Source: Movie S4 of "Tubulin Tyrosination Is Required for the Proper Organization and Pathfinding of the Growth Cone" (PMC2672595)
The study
Tubulin tyrosine ligase (TTL) puts back the last amino acid, a tyrosine, on α-tubulin. The authors compare precerebellar neurons from wild-type and TTL knock-out (TTL−/−) mouse embryos, in the animal, in hindbrain cultures and in collagen gels, to test what this modification does in axon growth and pathfinding.

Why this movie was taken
It shows a TTL−/− neuron at the border of a piece of E12.5 rhombic lip embedded in a collagen matrix, facing cells that secrete the attractant Netrin-1; Movie S3 is the wild-type counterpart. The neuron was electroporated with GFP, so the grey-level signal shows the shape of GFP-expressing cells. Single panel, filmed from the second day of culture with a 20× or 40× objective, one image every 5 or 10 min (which is not stated for this movie). No clock or scale bar is visible; the explant edge and the Netrin-1 source are not marked in the frames.

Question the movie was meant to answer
How do the neurites of a neuron without TTL behave at the border between explant and collagen, and does the neuron enter the collagen?

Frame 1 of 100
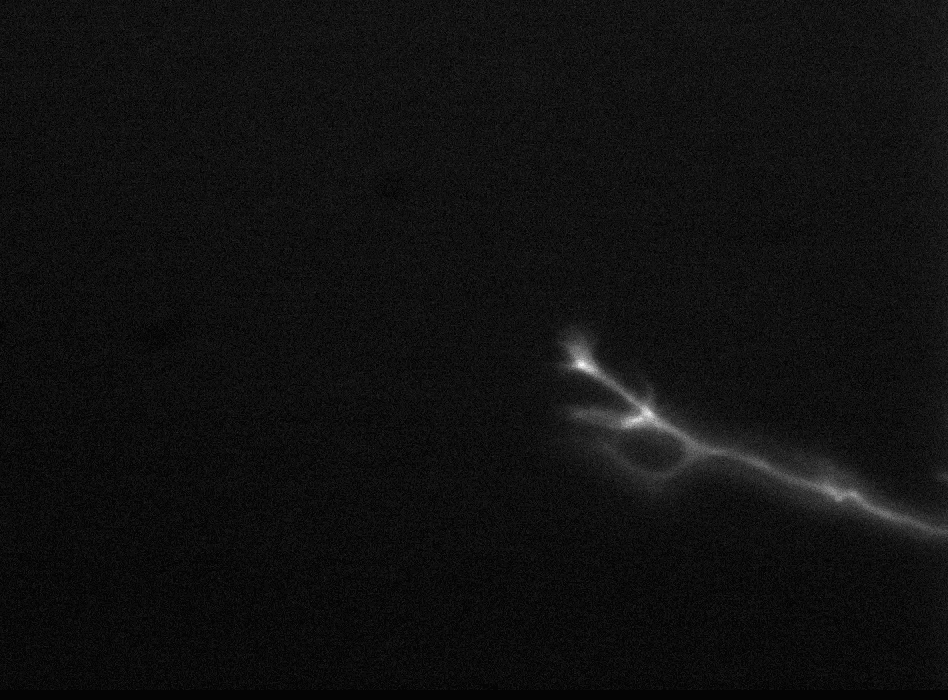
A precerebellar neuron lacking TTL is pushing a neurite to the explant border with its tip already split into several competing processes. A long, thin shaft ends in a bright growth cone with a fuzzy fan, probably lamellipodium and filopodia. Just behind it, a blunt side process leaves a bright node, and a fainter process curves around a dark gap, perhaps skirting an unlabelled cell or lying partly out of focus. The cell body is not identifiable, so the shaft presumably leads back to it beyond the field.

In such neurons, Netrin-1 acting through DCC normally biases growth-cone actin and adhesion toward the source, while dynamic microtubules probe the periphery and stabilise the chosen direction. TTL keeps α-tubulin tyrosinated. From other work, the terminal tyrosine helps CAP-Gly proteins such as CLIP-170 load onto microtubule plus ends, and lets kinesin-13 motors disassemble microtubules efficiently. Without it, microtubules are expected to be overly stable and poorly coupled to cortical guidance, so branches may fail to be pruned or committed. GFP fills the cytoplasm and reports shape only, not microtubules.

The experiment asks whether this tip selects one process and enters the collagen. A single frame cannot show which processes are growing or retracting, nor, with the edge unmarked, whether any has crossed.

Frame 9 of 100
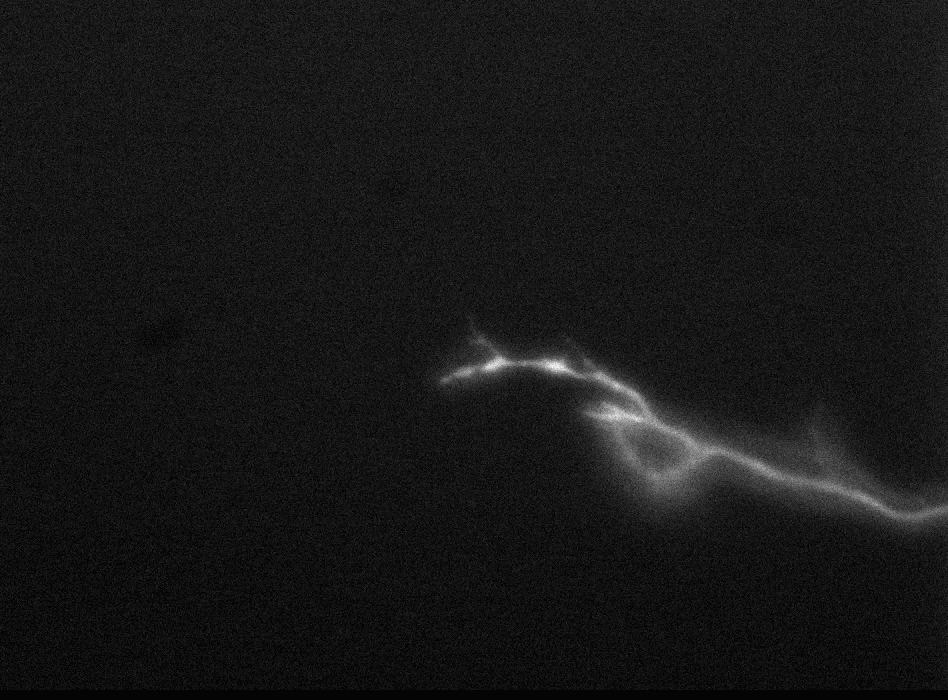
The neuron first consolidates its leading process, then reopens branching behind it. The leading growth cone spreads into two fans, just after a swelling flares at the shaft's fork; the fans come together as one broad cone, which turns and drives forward, laying down a thin new stretch of shaft. This TTL−/− axon can therefore still elongate, so the missing tyrosine does not simply block growth. Advance then stalls: the tip loses its compact bulb and tapers, leaving bright swellings and side twigs along the new segment. The swellings may be pooled cytoplasm or remnants of earlier growth-cone sites.

While the main cone leads, both side sites are pruned: the blunt process disappears and the curved process shrinks to a short, blurred stub at its base. As the cone narrows, both regrow. A process reappears near the old node, and the curved one arches out again until the two seem to meet, though overlap in depth could give the same picture. A diffuse protrusion also sprouts farther back on the shaft. Excessively stable microtubules could keep such sites primed for branching, but GFP cannot show this. Entry into collagen remains undecidable without a marked edge.

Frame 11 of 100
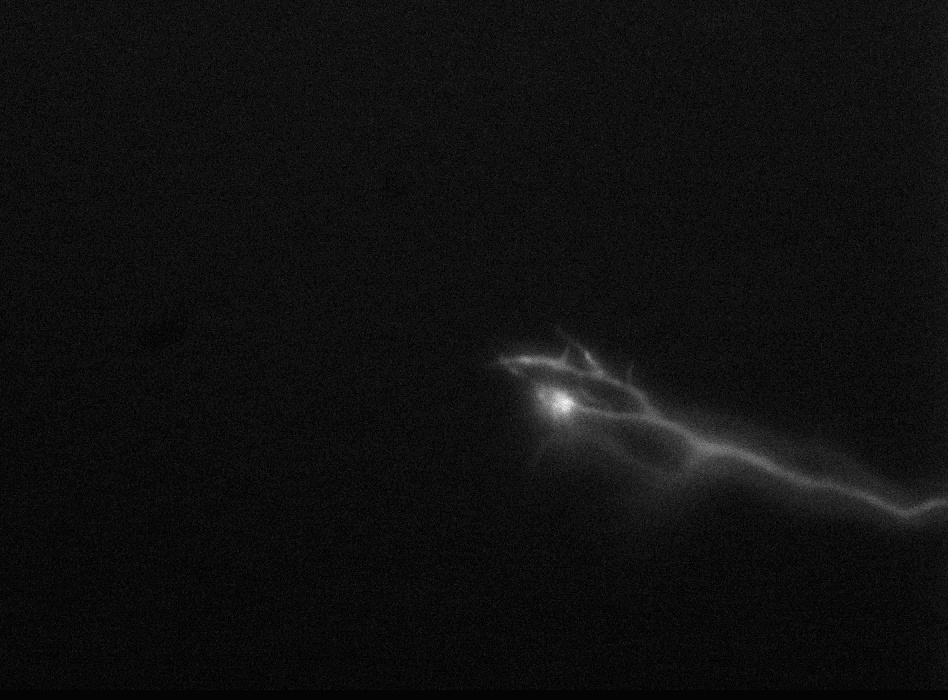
The neuron withdraws its leading branch while building up the rival behind it. The leading branch first loses its distal stretch, then its tip roughly holds position, with twigs standing along what remains. Meanwhile the second branch elongates from the node, and its tip swells into a bright, thick growth cone. So the new leading segment was not yet stable, weakening the earlier reading that this process had consolidated.

The swelling means more GFP-filled volume, probably cytoplasm and membrane gathering in an active cone. A rounded, paused cone is also possible, although thin processes still project around it. The curved process becomes fainter and less distinct, then appears as a thin strand toward this cone; a connection is unproven.

Retraction shows that loss of TTL does not lock every branch in place. Withdrawal probably combines actomyosin contraction with local microtubule loss or sliding. Whether the two branches compete for shared material, or simply respond to separate local contacts, cannot be told from GFP.

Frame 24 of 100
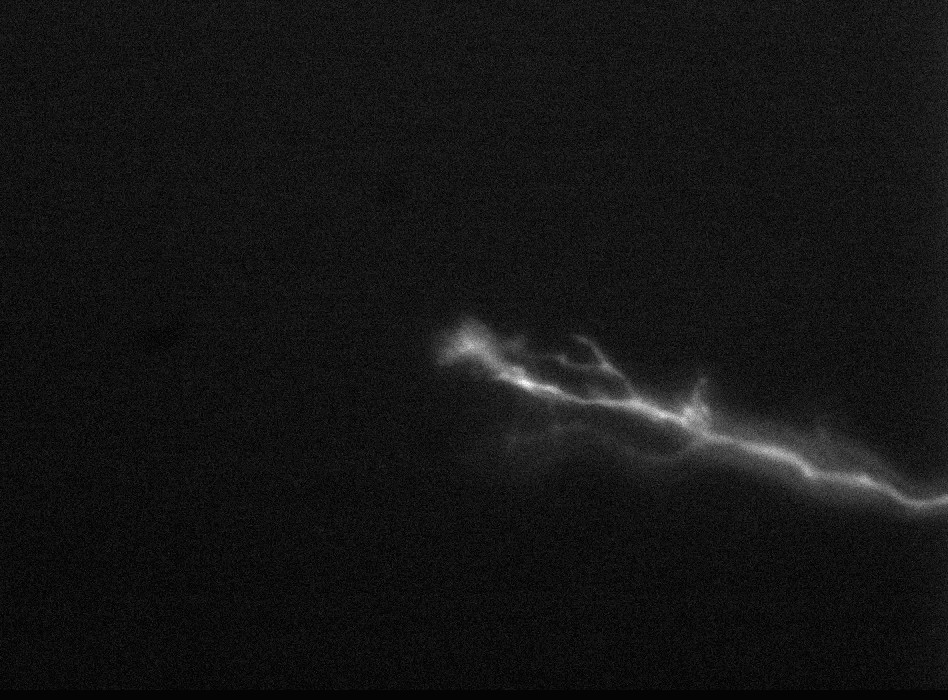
The second branch takes over the lead, but in surges rather than steady growth. Its cone advances, dims and pulls back slightly, then refills and spreads beyond its former limit, while the withdrawn branch persists as a thin forked twig. The curved process thickens and develops its own fuzzy tip before fading again. Its separate tip weakens the earlier suggestion that it joins the second branch.

Bright, ruffled swellings also appear repeatedly along the shaft, and one precedes the latest filling and advance of the lead cone. It brightens and fades at nearly one place over about five frames, with no visible travel. In cultured hippocampal neurons, growth-cone-like waves move toward the tip at about 2–3 µm/min, and whether they promote growth is disputed (PMC5741660). Local pooling or side sprouting therefore fits at least as well as a wave. Another GFP-positive axon following the same track could also contribute. A spiky protrusion now sits near the curved process's origin, so side activity continues.

This TTL−/− arbor can shift its lead yet keeps alternatives, consistent with incomplete pruning. Crossing into collagen remains unresolved.

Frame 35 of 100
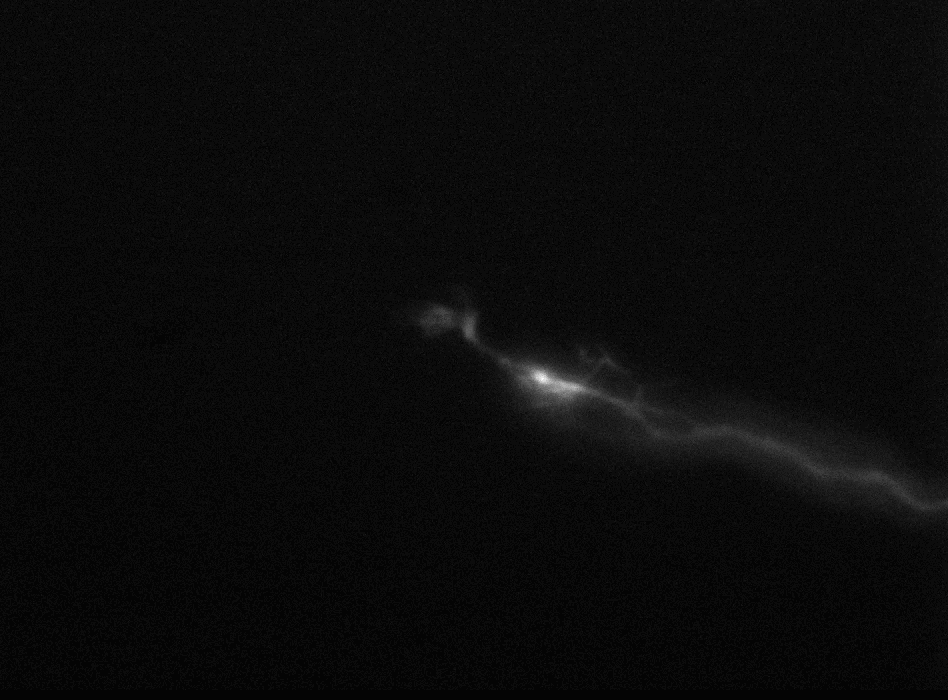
The neuron extends its lead cone, then fails to build that advance into robust shaft. The cone splits into two lobes, and one pushes forward around a sharp bend. It then dims and shrinks to a small rounded tip on a thin neck, pulling back slightly without fully retracting. This strengthens the surge-and-stall pattern; microtubules may not be consolidating behind the cone, though GFP cannot show that.

Meanwhile, GFP-rich material appears near the old branch node, and a bright, broad swelling later fills the shaft nearer the tip, at a spot that was already bright. A forward-moving growth-cone-like wave fits, but so do local pooling, a second GFP-positive axon or an arriving cell body. The intense swelling may exaggerate the dimming elsewhere if the display was rescaled.

The older forked branch gathers into a clump, re-extends as a beaded arc, then thins to twigs. The curved process loses its distinct outline, while two strands now separate near its base. Side processes are thus weakened but not fully cleared, and entry into collagen remains unproven.

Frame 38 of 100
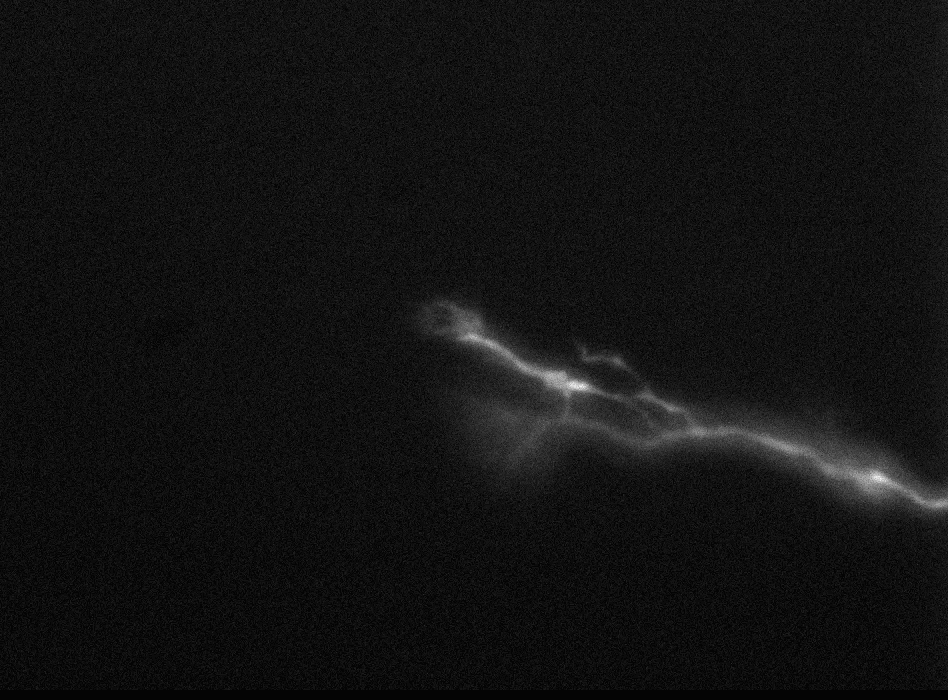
The neuron turns its stalled lead into thicker shaft while opening a new side front. The bright swelling breaks up into a smaller, elongated node as the thin neck ahead fills, its sharp bend straightens and the cone reopens into a looped fan. Cytoplasm and membrane from the swelling probably supplied this, with tension pulling the neck straight. My earlier reading that advances fail to become robust shaft was too strong: consolidation may simply lag. The swelling's dispersal also argues against an arriving cell body.

A diffuse fan appears beside the node, joined to it by a short bridge and apparently to the shaft by a separate strand. It could be a new growth cone, the curved process re-emerging or a second GFP-positive axon. Another swelling brightens farther back, but it grows in place without moving toward the tip, so local pooling is likelier than an arriving growth-cone-like wave. The older twigs persist as a forked arc. Rescaling as the brightest spot fades may sharpen these strands, but the fan and the neck's changed shape are real. Thus TTL loss permits consolidation here without leaving a single path.

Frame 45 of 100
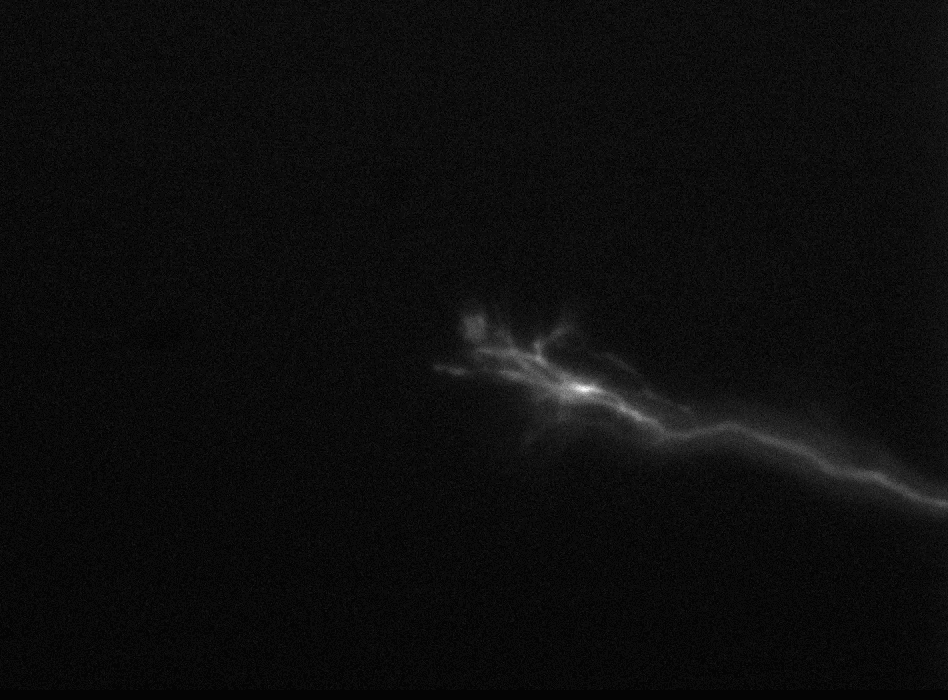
The neuron gives up the lead shaft it had just thickened and builds a new growth front from the node behind it. The neck drains first, and the looped cone shrinks to a small rounded remnant with no clear connection, perhaps held by a very fine thread or shed. Meanwhile the node fills and fans out spiky protrusions, which lengthen into several roughly parallel branches, one forked and one ending in a separate-looking tip level with the old cone. My earlier reading that the neck had consolidated was premature.

The side fan resolves into a thin, curved process with its own tip, then fades, by retraction or loss of focus. Behind the node, the looping strands give way to one thicker shaft. The swelling farther back dims where it stands, with no bright spot passing from it to the node, so it probably disperses locally; the node may instead be fed by the draining neck. A second GFP-positive axon remains possible.

Growth supply therefore seems intact, but commitment fails: without TTL, microtubules probably enter several branches without stabilising one. The reach has hardly advanced, and collagen entry remains unproven.

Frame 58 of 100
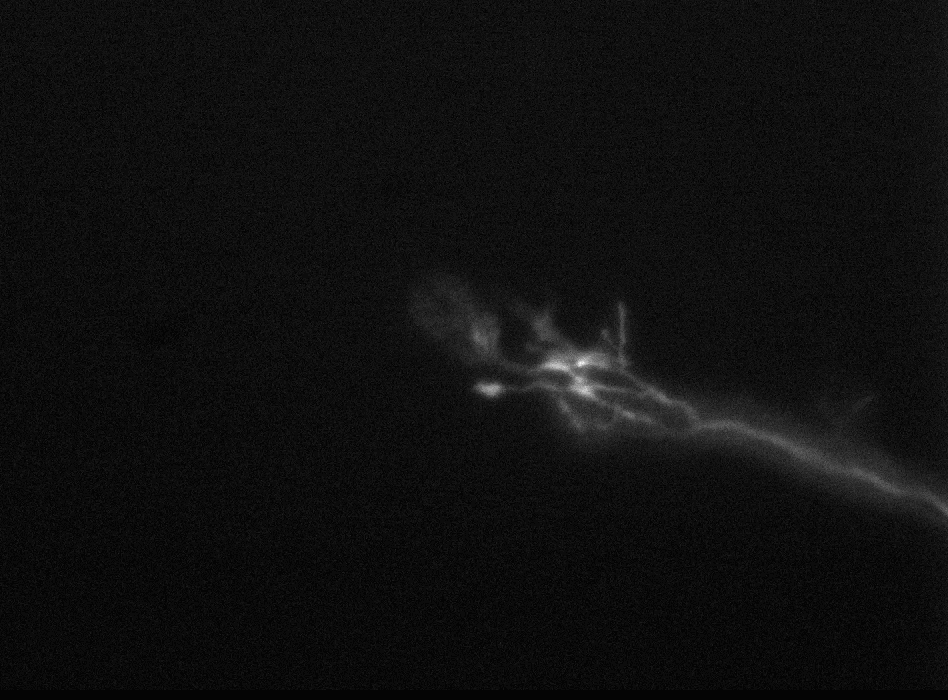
The neuron keeps launching growth from the node but splits it among rivals. The node bursts into spiky protrusions, then sends out a fork-tipped side branch at a steep angle to the shaft. This loses its fork, becomes beaded, condenses into a thick club and withdraws completely; new forked and straight twigs then erupt from the side it vacated. As the club shortens, a forward branch that had spread a cone shoots out as a thin thread with a bulbous tip, then pulls back, leaving a fine trailing filament before rounding into a compact bulb. Meanwhile a diffuse fan broadens and extends beside it, ending as a blurred, rounded disc, probably out of the focal plane.

The old cone remnant meets a bright strand early on, so my suggestion that it was shed now looks unlikely.

The single shaft behind the node opens into a mesh of strands and loops, through new branching or separation of bundled axons. Protrusion thus seems vigorous while consolidation fails; without TTL, microtubules may support many branches without sustaining one, though GFP cannot show this. The brief forward reach is not clear evidence of collagen entry.

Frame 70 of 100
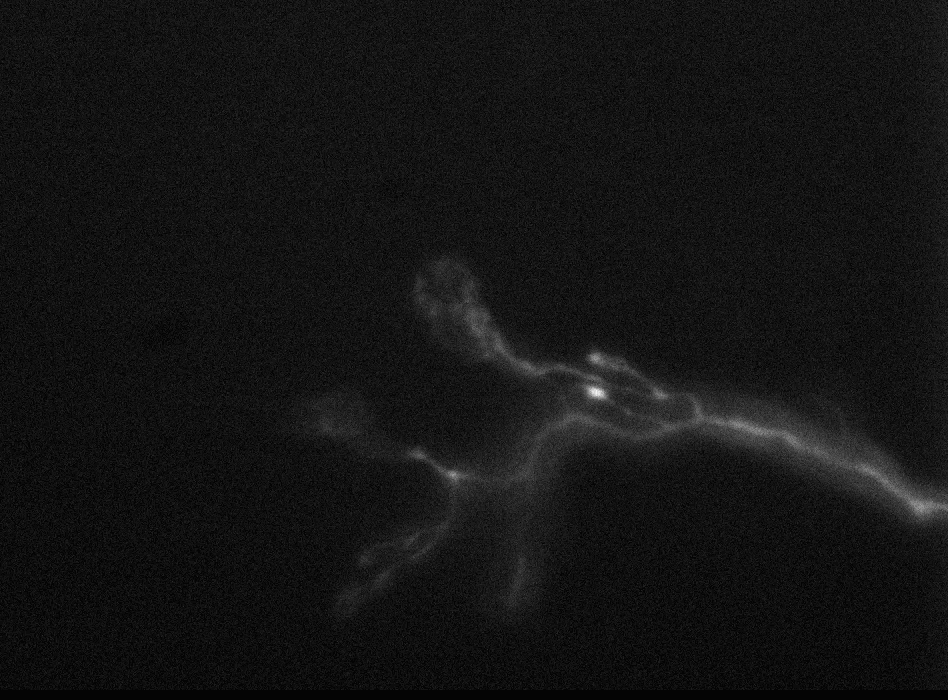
The neuron abandons its short branches at the node and grows a new, multiply branched front from a strand that bypasses it. The forward branch and its bulb withdraw, and the spiky side processes collapse into two bright knobs, one of which then dims, as expected of retracting tips. Meanwhile a blurred process bends steeply away from the lower strand, probably at another depth. It extends quickly, then splits: one arm runs steeply off the shaft, and another forks into a split-tipped branch and a forward process leading toward a faint, diffuse fan. A second GFP-positive axon following the shaft could also produce this.

The older fan resolves into a hollow disc on a clear neck and makes no progress. Its beaded rim keeps the same size throughout, which suits a compact tip lying out of focus better than a living, looped growth cone; either way, this branch has stopped. Pruning is therefore effective here, which tempers my earlier emphasis on incomplete pruning; what persists is repeated splitting of new growth. Without TTL, microtubules may invade several arms without favouring one, but GFP cannot show this. The forward reach has increased, though collagen entry remains unproven.

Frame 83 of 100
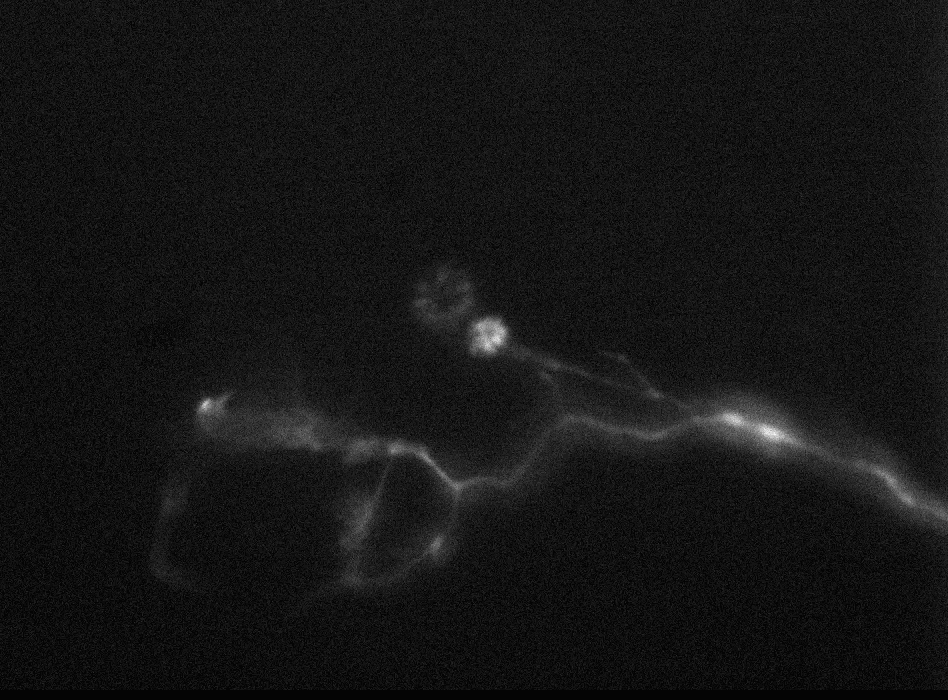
The neuron pushes its bypassing front to its farthest reach yet, but the leading process then turns steeply aside. Its faint fan fills into a broad, diffuse process, and the tip bends almost at a right angle, extends and ends in a hooked foot, while a bright spiky spot forms at the bend. This could be deflection at the explant border, but the unmarked edge and blurred focus leave that unproven.

Pruning continues: the steep arm lengthens, then fades. The lower branch loses its fork, then grows a tip that curls back. A twig on the lead forks, and a straight strand later spans toward that curled tip, perhaps only crossing it.

The stopped branch quickly pulls its neck back into a compact, persistent bulb, while the hollow disc ahead keeps its size and place. The bulb shows a similar beaded outline, so both are probably rounded remnants seen out of focus. As the knobs withdraw, a shaft swelling brightens to more than three times the neighbouring shaft, then drifts slightly away from the tip while a second peak forms ahead of it. Cytoplasm is thus probably pooling there rather than travelling forward. Without TTL, weak microtubule guidance may favour the turning, though GFP cannot show it.

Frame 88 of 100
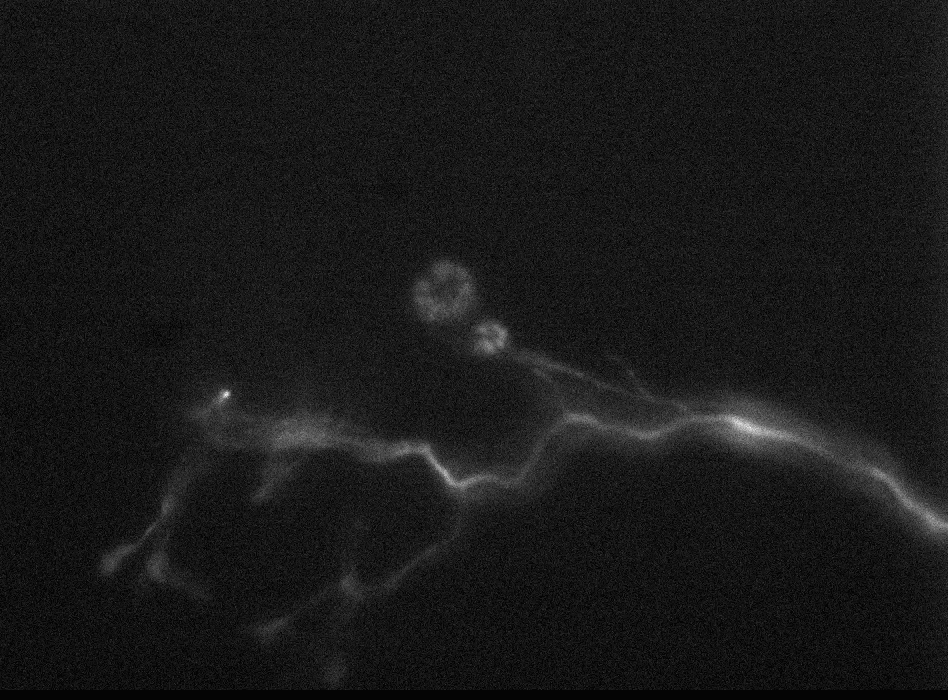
The neuron carries the steep turn into fresh growth, then splits the new tip again. The turned arm lengthens and thickens and a second, club-shaped tip emerges beside its hooked foot, so it ends as a fork rather than a single cone. The lower branch also extends a forward process, and another drops from the same junction. Both fronts are now growing at an angle to the original shaft, which would fit guidance along the explant border, but no edge is visible.

The strand spanning the two branches detaches from the lead, rounds at its free end, touches or crosses it again, then shrinks toward the lower junction. It was therefore probably a side process of the lower branch. The spike at the bend lengthens only briefly, while a short side process appears beneath the lead.

The shaft swelling regathers into one peak and stays in place, still about twice as bright as the neighbouring shaft, so nothing here shows it supplying these arms. The bulb dims while the ring ahead stays fixed and becomes clearer, as remnants at different depths might. Without TTL, microtubules may support each arm without selecting one.

